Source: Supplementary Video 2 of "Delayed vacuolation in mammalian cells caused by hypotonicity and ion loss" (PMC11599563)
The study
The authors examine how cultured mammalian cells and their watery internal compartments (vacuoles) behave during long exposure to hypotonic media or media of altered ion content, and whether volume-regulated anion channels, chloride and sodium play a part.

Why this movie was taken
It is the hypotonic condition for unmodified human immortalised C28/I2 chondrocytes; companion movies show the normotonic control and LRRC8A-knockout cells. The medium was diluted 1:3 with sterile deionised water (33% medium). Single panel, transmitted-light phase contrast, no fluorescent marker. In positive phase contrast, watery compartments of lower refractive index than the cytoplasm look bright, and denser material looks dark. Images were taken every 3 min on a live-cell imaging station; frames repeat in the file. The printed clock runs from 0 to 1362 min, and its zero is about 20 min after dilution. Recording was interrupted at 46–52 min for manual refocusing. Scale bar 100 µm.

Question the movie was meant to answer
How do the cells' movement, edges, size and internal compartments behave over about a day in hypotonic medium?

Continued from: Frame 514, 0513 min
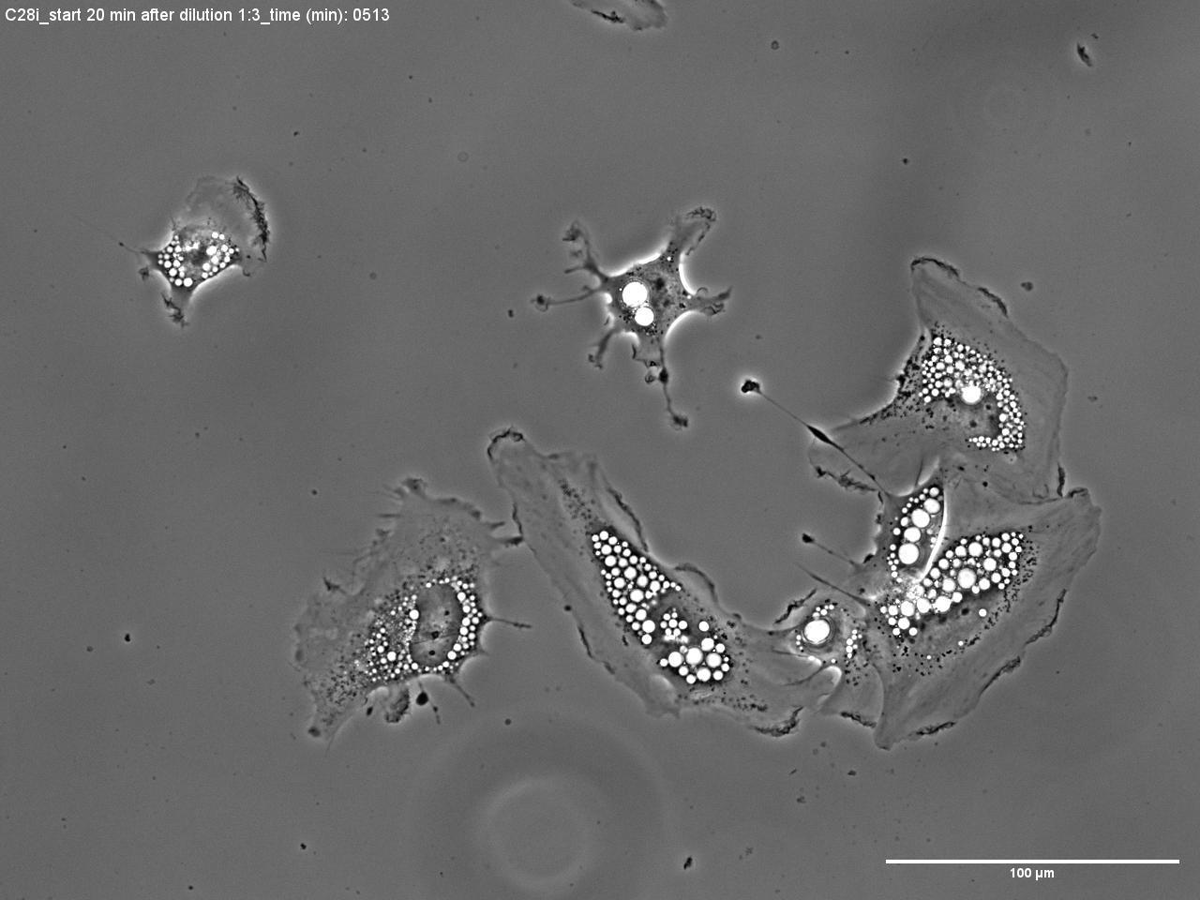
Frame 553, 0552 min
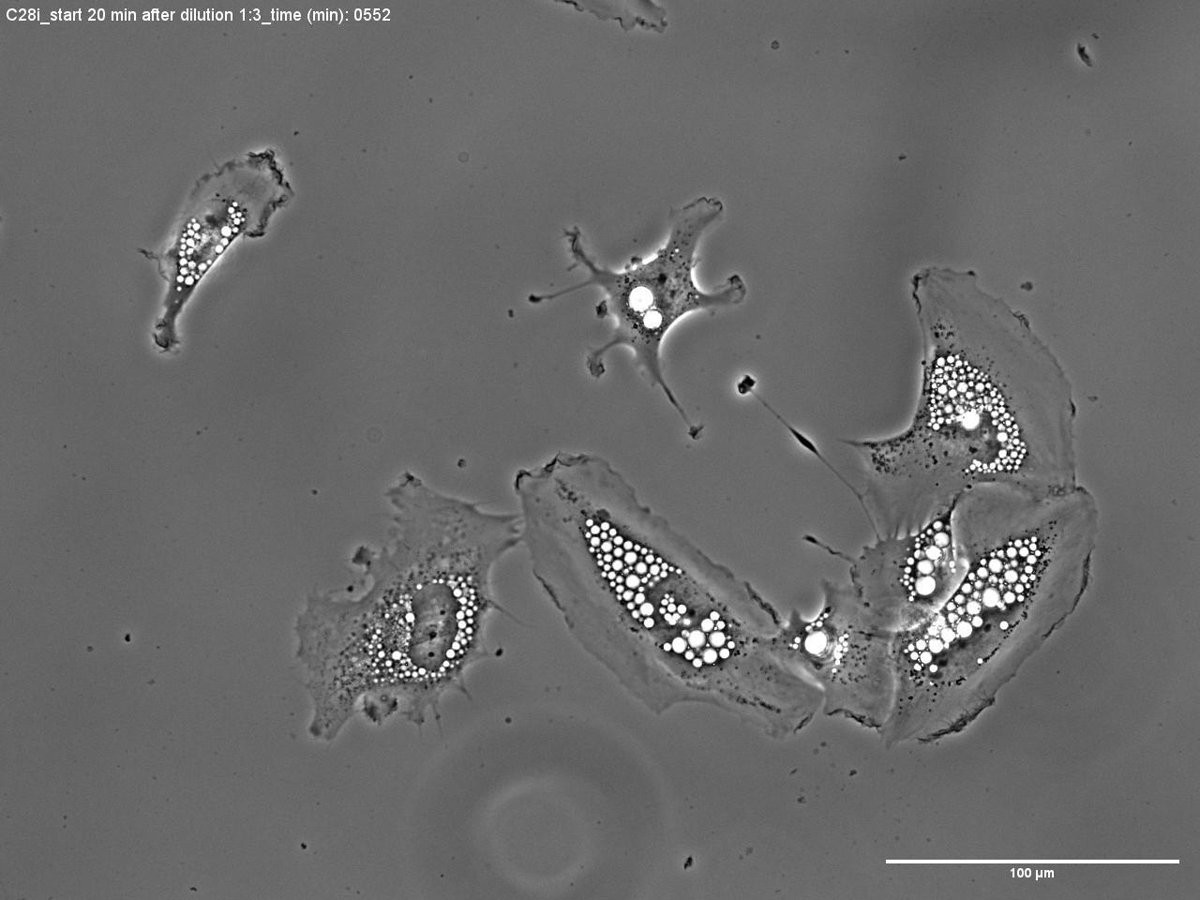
The chondrocytes keep repolarising while vacuole filling continues unevenly: the upper right cell's vacuoles gain about a tenth in area in 40 minutes, and the central cell's hardly change. The upper left cell turns its fan into a spindle, with a ruffled front and a trailing tail, and its vacuoles stream into line along that axis. The right cell's wedge stretches back into a band of similar-sized vacuoles, again showing that cell shape governs packing.

The central cell draws in its upper tip, then rebuilds it as a broad, ruffled front, probably by renewed actin protrusion. The mounded cell recovers further: it spreads a lamella toward the cell-free space and its bright edge softens, so its earlier contraction was reversible. The upper right cell instead withdraws its lower flank, leaving fine fibres and a taut concave edge that suggests contraction between remaining adhesions; dark granules stay crowded in the pointed remnant. The star-shaped cell drops or shortens several arms while widening others and losing some of its halo, a modest, still incomplete flattening around its two vacuoles.

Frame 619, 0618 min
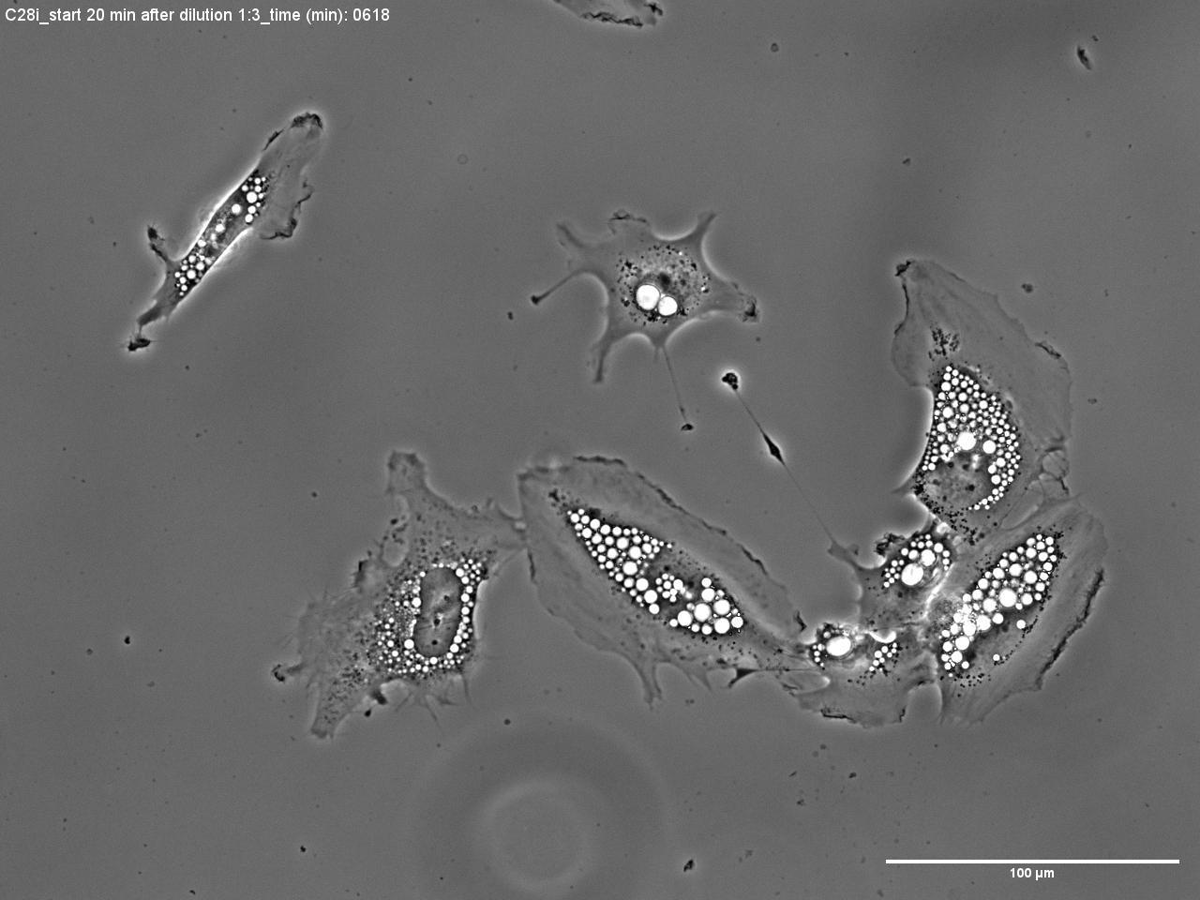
The chondrocytes keep exchanging trailing edges for new fronts, and the upper right cell's vacuoles widen again, by nearly a fifth in area within about an hour, while those of the central and lower left cells hold steady. Filling therefore proceeds at different times in different cells. The upper right cell withdraws its pointed lower flank, mostly by about 590 min, leaving a smooth, taut concave edge beside the vacuole field; actomyosin tension probably pulled it free of its last adhesions there. A small lamella starts above that edge at the same time. The central cell retracts its lower tip into spikes, while its vacuoles keep their order.

The mounded cell loses part of the lamella it had regained and rearranges its vacuole chain into a rosette around one or two large compartments, so its recovery is not stable. Packing explains this, though fusion is possible because the compartments overlap. The small cell beside the central cell retracts a spike, then broadens its lower lamella.

The star-shaped cell finally widens: membrane fills between several arms, its halo weakens and its granules spread out, yet its two vacuoles persist. The upper left cell stretches further, lining its vacuoles along its axis.

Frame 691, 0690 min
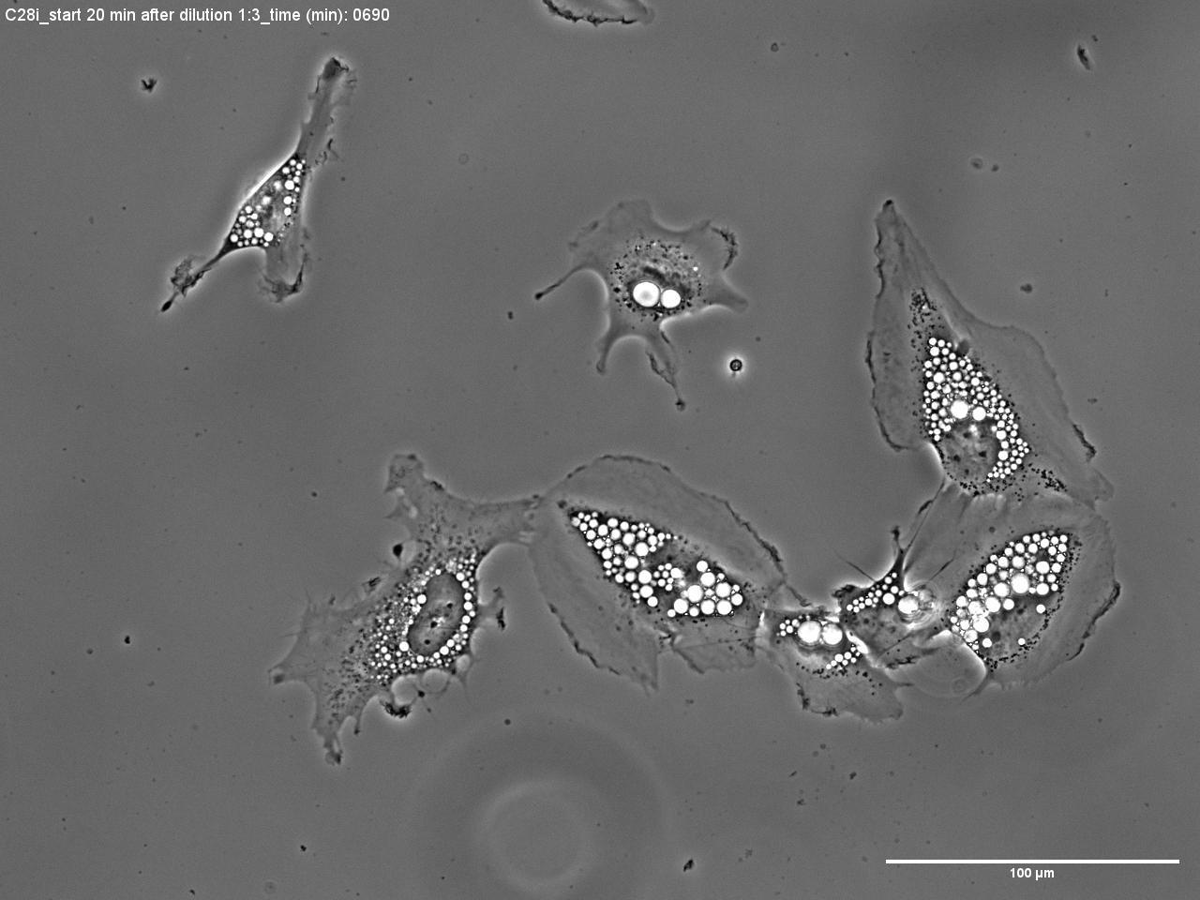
The chondrocytes free old attachments and build new fronts, while vacuole area gains a little in the central cell and holds in the upper right cell. In the mounded cell, the long beaded thread persists until about 654 min and is gone by 666 min, leaving its rounded distal bead. The thread probably broke and recoiled under tension, since a dark bead snaps back to the cell's side at once. The cell body then shifts toward the small cell beside the central cell and draws its vacuole rosette out, so rosette packing was reversible. The right cell spreads a lamella past it toward the upper right cell.

The upper right cell repolarises: the ruffled lamella above its concave flank, still small at 618 min, advances along that flank while its tip lengthens, and its vacuole field narrows to fit. The small cell now shows two large vacuoles instead of one, by unstacking or fusion. The star-shaped cell fills more gaps between arms and widens its lower thread, keeping both vacuoles. The upper left cell gathers its line of vacuoles into a wedge as it advances.

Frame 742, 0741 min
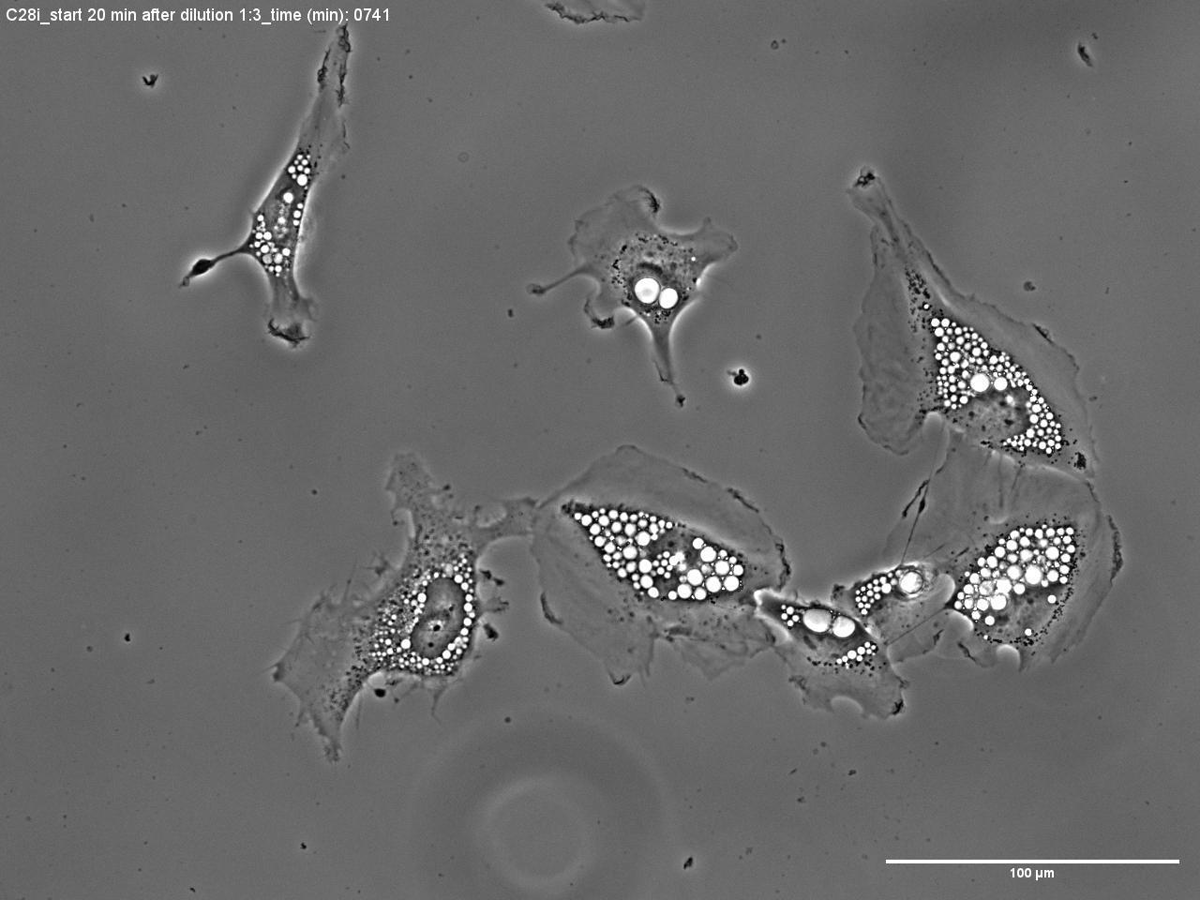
The chondrocytes keep letting go of narrow arms and reorganising along new axes, while their vacuoles show no clear growth over these 50 minutes. The mounded cell thins its upward spike between about 699 and 717 min, leaving another beaded thread across the right cell's lamella; its body then rounds off and its vacuoles line up beside the large one. Membrane and cytoplasm probably lag behind at adhesions that resist the contracting body.

The star-shaped cell withdraws one lower arm and tapers the other into a single tail beneath a broad, ruffled upper lamella, so it is beginning to polarise. The upper left cell lengthens at both ends and strings its vacuoles out again as its side arm thins to a thread with a swollen tip. The upper right cell broadens its left lamella and draws in its lower corner, packing vacuoles alongside the nucleus. The small cell's two large vacuoles press together without merging, so contact alone does not ensure fusion.

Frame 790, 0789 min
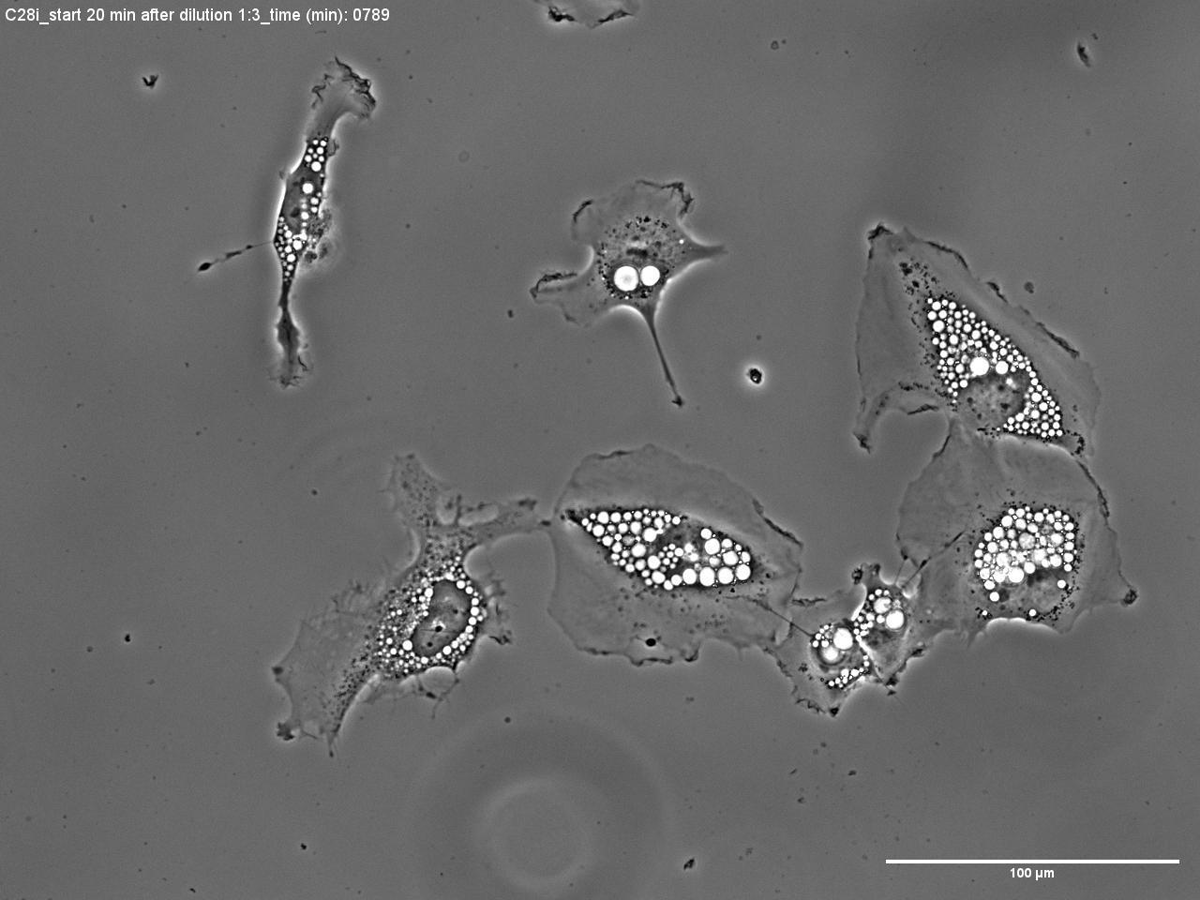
The chondrocytes are pulling in narrow processes and rounding their bodies, while the upper right cell's vacuoles gain about a tenth in area and the central cell's stay level. The mounded cell draws its beaded thread back toward its body by about 765 min, then slides against the small cell. That neighbour loses its pointed arm, leaving a fine fibre over the central cell, and both become compact and bright-edged, probably because actomyosin contraction outpaces adhesion. The small cell's two large vacuoles now partly overlap; stacking in the taller body explains this without fusion.

The central cell fills its lower notch with a convex lamella. The right cell gathers its vacuole band into a crowded, overlapping cluster. The star-shaped cell thins its tail to a thread as its left arm becomes a ruffled lamella, advancing the polarisation while keeping both vacuoles. The upper left cell narrows, strands its side arm's swollen tip on a thread and fans out its upper end. The upper right cell withdraws its tip, blunting it, and sharpens its lower flank around a deepening concave edge.

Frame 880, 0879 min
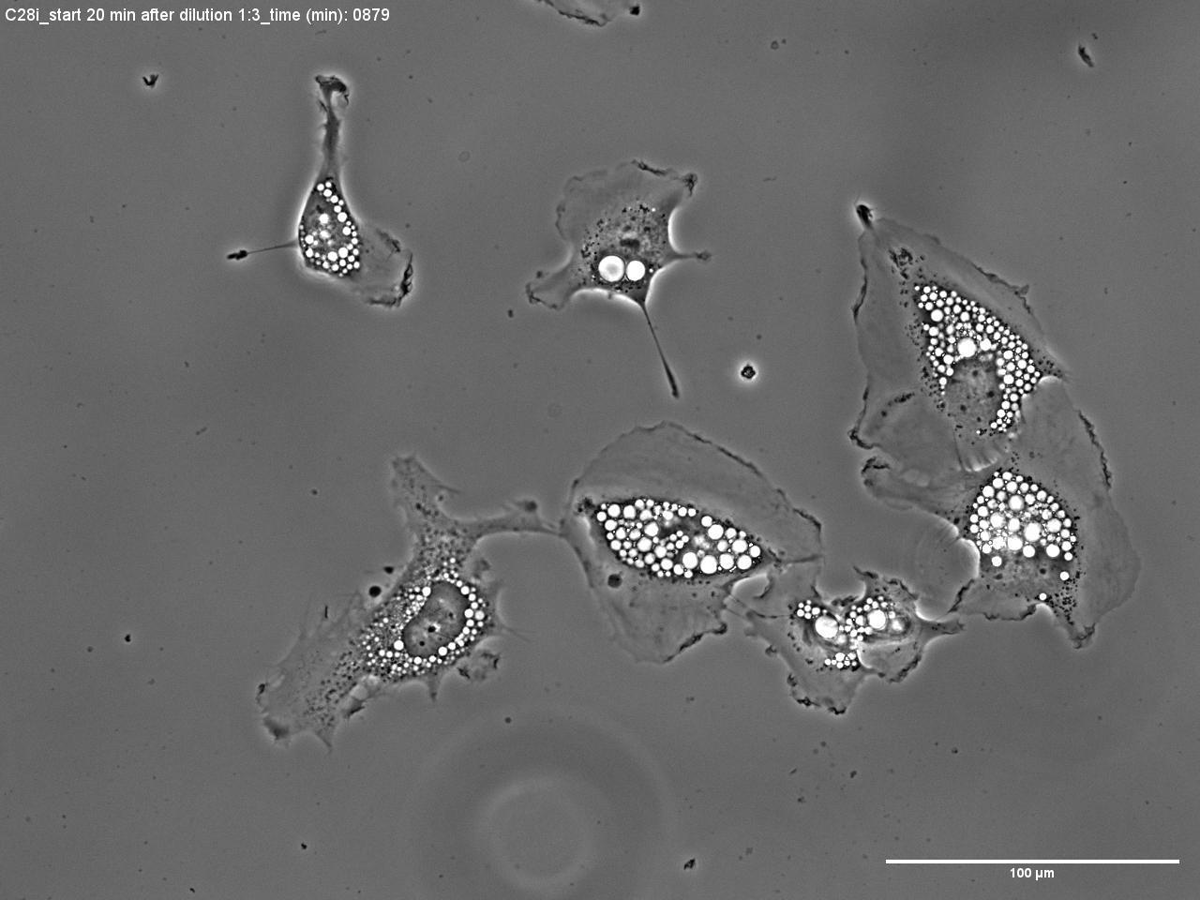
The chondrocytes fill gaps with new lamellae and pull in their old rears, while the vacuoles of the central and upper right cells gain only about a twentieth in area over an hour and a half, so filling is now slow. The upper left cell repolarises fastest: a new ruffled lamella fans out from one side from about 813 min while the lower tail is still shortening, and the tail is gone only after 840 min, with the vacuoles gathered around the nucleus. Front assembly therefore does not wait for the rear to let go.

The upper right cell fills its concave flank with a lamella by about 834 min and later frees its opposite corner, leaving fibres toward the right cell. That neighbour extends a ruffled arm below it as the margin beneath the arm becomes a taut concave edge.

The mounded and small cells re-spread, so their compaction was again reversible. In the flatter small cell only one large vacuole stays distinct, and it is no wider than before, about 7 to 8 µm. Fusion should have widened it, so its partner more likely lies hidden or has shrunk. The star-shaped cell keeps both vacuoles.

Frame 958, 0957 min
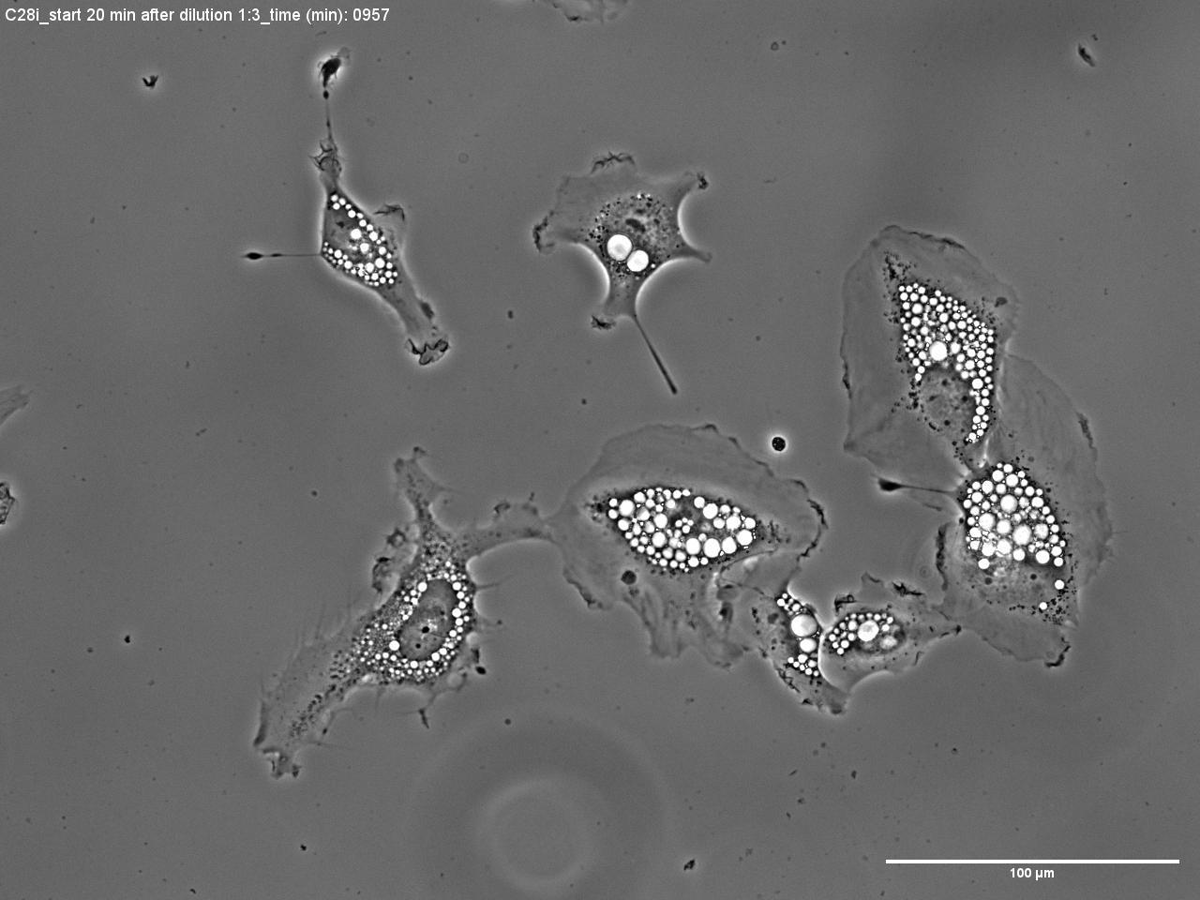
The chondrocytes keep shedding old attachments and rebuilding fronts, while their vacuoles show no net growth in this interval. The right cell collapses its ruffled arm into a stalk with a swollen tip by about 930 min, then fills its taut concave margin with a lamella. Contraction probably drains the arm around a stubborn distal adhesion while actin assembly moves below. The upper right cell frees its pointed tip early and becomes broad and smooth-edged.

The upper left cell stretches away from its upper tail, which thins late to a beaded thread. The central cell blunts its right tip into a ruffle while its lower margin breaks into lobes. The small and mounded cells develop a sharp boundary as they separate. The small cell again shows a second sizeable vacuole beneath its largest, about 5 µm wide and so smaller than the one lost from view; it may have been hidden and shrunk, or be a different one now filling. The star-shaped cell's two vacuoles rotate without merging.

